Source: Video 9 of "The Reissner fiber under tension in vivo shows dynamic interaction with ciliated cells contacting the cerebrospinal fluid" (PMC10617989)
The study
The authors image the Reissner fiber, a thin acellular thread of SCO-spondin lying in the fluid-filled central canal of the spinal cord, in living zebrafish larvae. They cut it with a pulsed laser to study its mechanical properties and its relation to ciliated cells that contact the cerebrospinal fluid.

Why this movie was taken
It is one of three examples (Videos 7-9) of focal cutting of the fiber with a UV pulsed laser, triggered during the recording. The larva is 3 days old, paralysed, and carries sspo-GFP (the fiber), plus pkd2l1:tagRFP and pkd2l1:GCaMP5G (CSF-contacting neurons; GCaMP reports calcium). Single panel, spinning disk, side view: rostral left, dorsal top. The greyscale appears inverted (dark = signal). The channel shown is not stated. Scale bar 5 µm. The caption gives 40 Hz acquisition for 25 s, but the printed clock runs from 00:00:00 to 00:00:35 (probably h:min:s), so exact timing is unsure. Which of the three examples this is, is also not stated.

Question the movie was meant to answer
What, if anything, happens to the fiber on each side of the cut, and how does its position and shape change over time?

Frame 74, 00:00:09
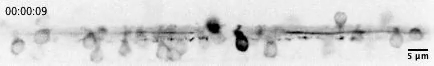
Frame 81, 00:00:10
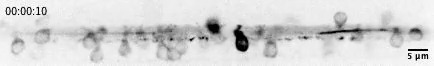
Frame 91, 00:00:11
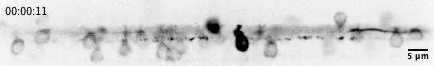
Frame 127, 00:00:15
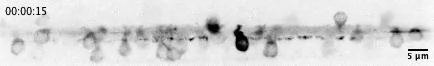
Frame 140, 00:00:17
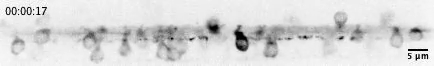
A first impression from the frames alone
Stop-and-go retraction of the caudal half near neuronal apical endings. Seen: the caudal tip nearly pauses and speeds up, slows beneath the dorsal neuron and speeds up after it, and slows again before the two far caudal neurons and then more than doubles its pace. Established: simple relaxation against uniform drag should decelerate smoothly. Inference: successive weak attachments, perhaps to microvilli, cilia or material on apical endings, catch and release the fiber. Attachment along the unseen caudal part could do the same.

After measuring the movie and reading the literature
Cut Reissner fiber recoils unevenly, not neuron by neuron
After a laser cut, the tailward half of the thread in one zebrafish larva's spinal canal recoiled in slow and fast spells, but only 3 of 6 neuron endings lay near a slow spell, no better than chance, so what slows the thread is unknown.

The claim that cell endings catch the recoiling Reissner fiber did not pass its test: slow spells lay near 3 of 6 endings in Video 9, no better than chance. What could settle the cause (removing neurons or cilia, or raw frames from many fish) cannot be run here.

The uneven recoil itself is real. The Reissner fiber is a stretched thread, and a cut half should recoil and slow smoothly. In this one retraction the caudal tip runs at about 5.3 px/frame, drops to 1.7, rises to 2.6, falls to 1.0, jumps to 2.4, falls to 0.7 and rises to 1.8: three slow-then-fast changes. Jitter is about 0.3 px and thresholds agree. Smooth curves leave much larger residuals. The clock is regular and no frame jump occurs in this stretch. "Stop" is too strong: the tip mostly slows.

Sliding the ending positions along the canal matches slow spells about as well as the real positions (p 0.35-0.41). The same test found planted slowing at every ending in all simulations, so slowing at every ending is unlikely. Holding by only some endings remains possible. The sharpest mid-course jump occurs where no in-focus ending lies.

In Video 8 the tip curls by a dorsal neuron's ending and then leaves about three times faster, and it stalls once more further on. Its alignment test depends on an offset chosen afterwards and has residuals of the wrong sign, so I do not count it as support. Video 7 is too fast to judge. Slow-then-fast recoil is thus seen in 2 of 3 larvae, chosen by the authors as examples.

Two measurements bear on the cause and pull apart. From frame 84 to 106 a spot about 14 µm ahead moves in step with the tip, so the brake may lie out of view. Yet a bend stays fixed near x 385 while the fiber slides through it, and the tip drops and jumps as it fades. I infer uneven resistance along the moving fiber; its source is untested.

A delay was missed: the fiber stays put for about 28 frames after the flash, then both halves let go in one frame interval. Late breakage of a weakened fiber is likeliest (inference).

The source paper already reports retention, deformation and suspected contact, and plots stepped traces. New are the measured phases, the fixed bend, the delay and the negative alignment test. No other recoil study appeared in searches.

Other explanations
1. Catches on CSF-contacting neuron endings (first reader), about 15% as the main cause. For: slow spells near 3 of 6 endings in Video 9; Video 8's curl at a dorsal ending. Against: the shift test gives p 0.35-0.41, while the same test finds planted slowing at every ending in 100% of simulations, even at a 40% slowing. So slowing at every ending is unlikely; a subset of endings is not excluded. Two endings are crossed at high speed and the last, at x 414, without slowing. In Video 8 the shift test gives p 0.16, 0.04 and 0.00 for offsets 0, -5 and -10 px, but the observed mean residual is positive (0.33, 0.26, 0.14), meaning the tip is not slower than trend there in absolute terms. With 4 endings and post hoc offsets I do not count it as support.

2. Events in the unseen caudal part, or slack taken up there, about 25%. For: rigid co-motion in frames 84-106. Against: the fixed bend and tip drop are local.

3. Timing or tracking artefact, about 5%. Against: regular clock, no frame jumps, three thresholds agree. The movie is not the raw recording, so dropped frames cannot be fully excluded.

4. Smooth relaxation alone: rejected by the residuals.

For the initial hold: late rupture of a bleached, weakened fiber (about 75%, inference). Glow from two bright neurons could mimic part of the ridge. Fig 3C also draws the cut mark caudal to the gap (by my matching of cells), which I cannot explain.

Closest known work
PMC10617989 (opened; nearest): same movies. Same: slow retraction, retention, deformation, suspected contact with cells and cilia, uneven plotted traces. Left as new: the measured slow-then-fast phases, the fixed bend, tip-marker co-motion, the delayed release, and the alignment test that came out negative for every-ending slowing.
PMC7591253 (opened in passages): functional link between fiber and these neurons in embryos, and SCO-spondin material near the fiber; no cutting mechanics in the passages read.
PMC10696872 (opened in passages): mouse SCO-spondin knockout; no laser or recoil match.
PMC6493769, PMC6089837, PMC7240301: search results only, not opened.
Orts-Del'Immagine 2020: not opened; cited by the source for fiber contact with neuronal cilia in fixed tissue.

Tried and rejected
Alignment of slow spells with endings: negative in Video 9. The test was checked with planted slowing at all six endings and detected it in 100% of 60 runs per setting; it was not checked for slowing at only some endings. Rostral tip tracking in Video 9 failed twice: it locked on a bright neuron and the gap edge. Tracking of a faint trailing line locked on a static spot, and a second fiber marker merged with a static neuron ending. Endings were placed by eye on the late average image.

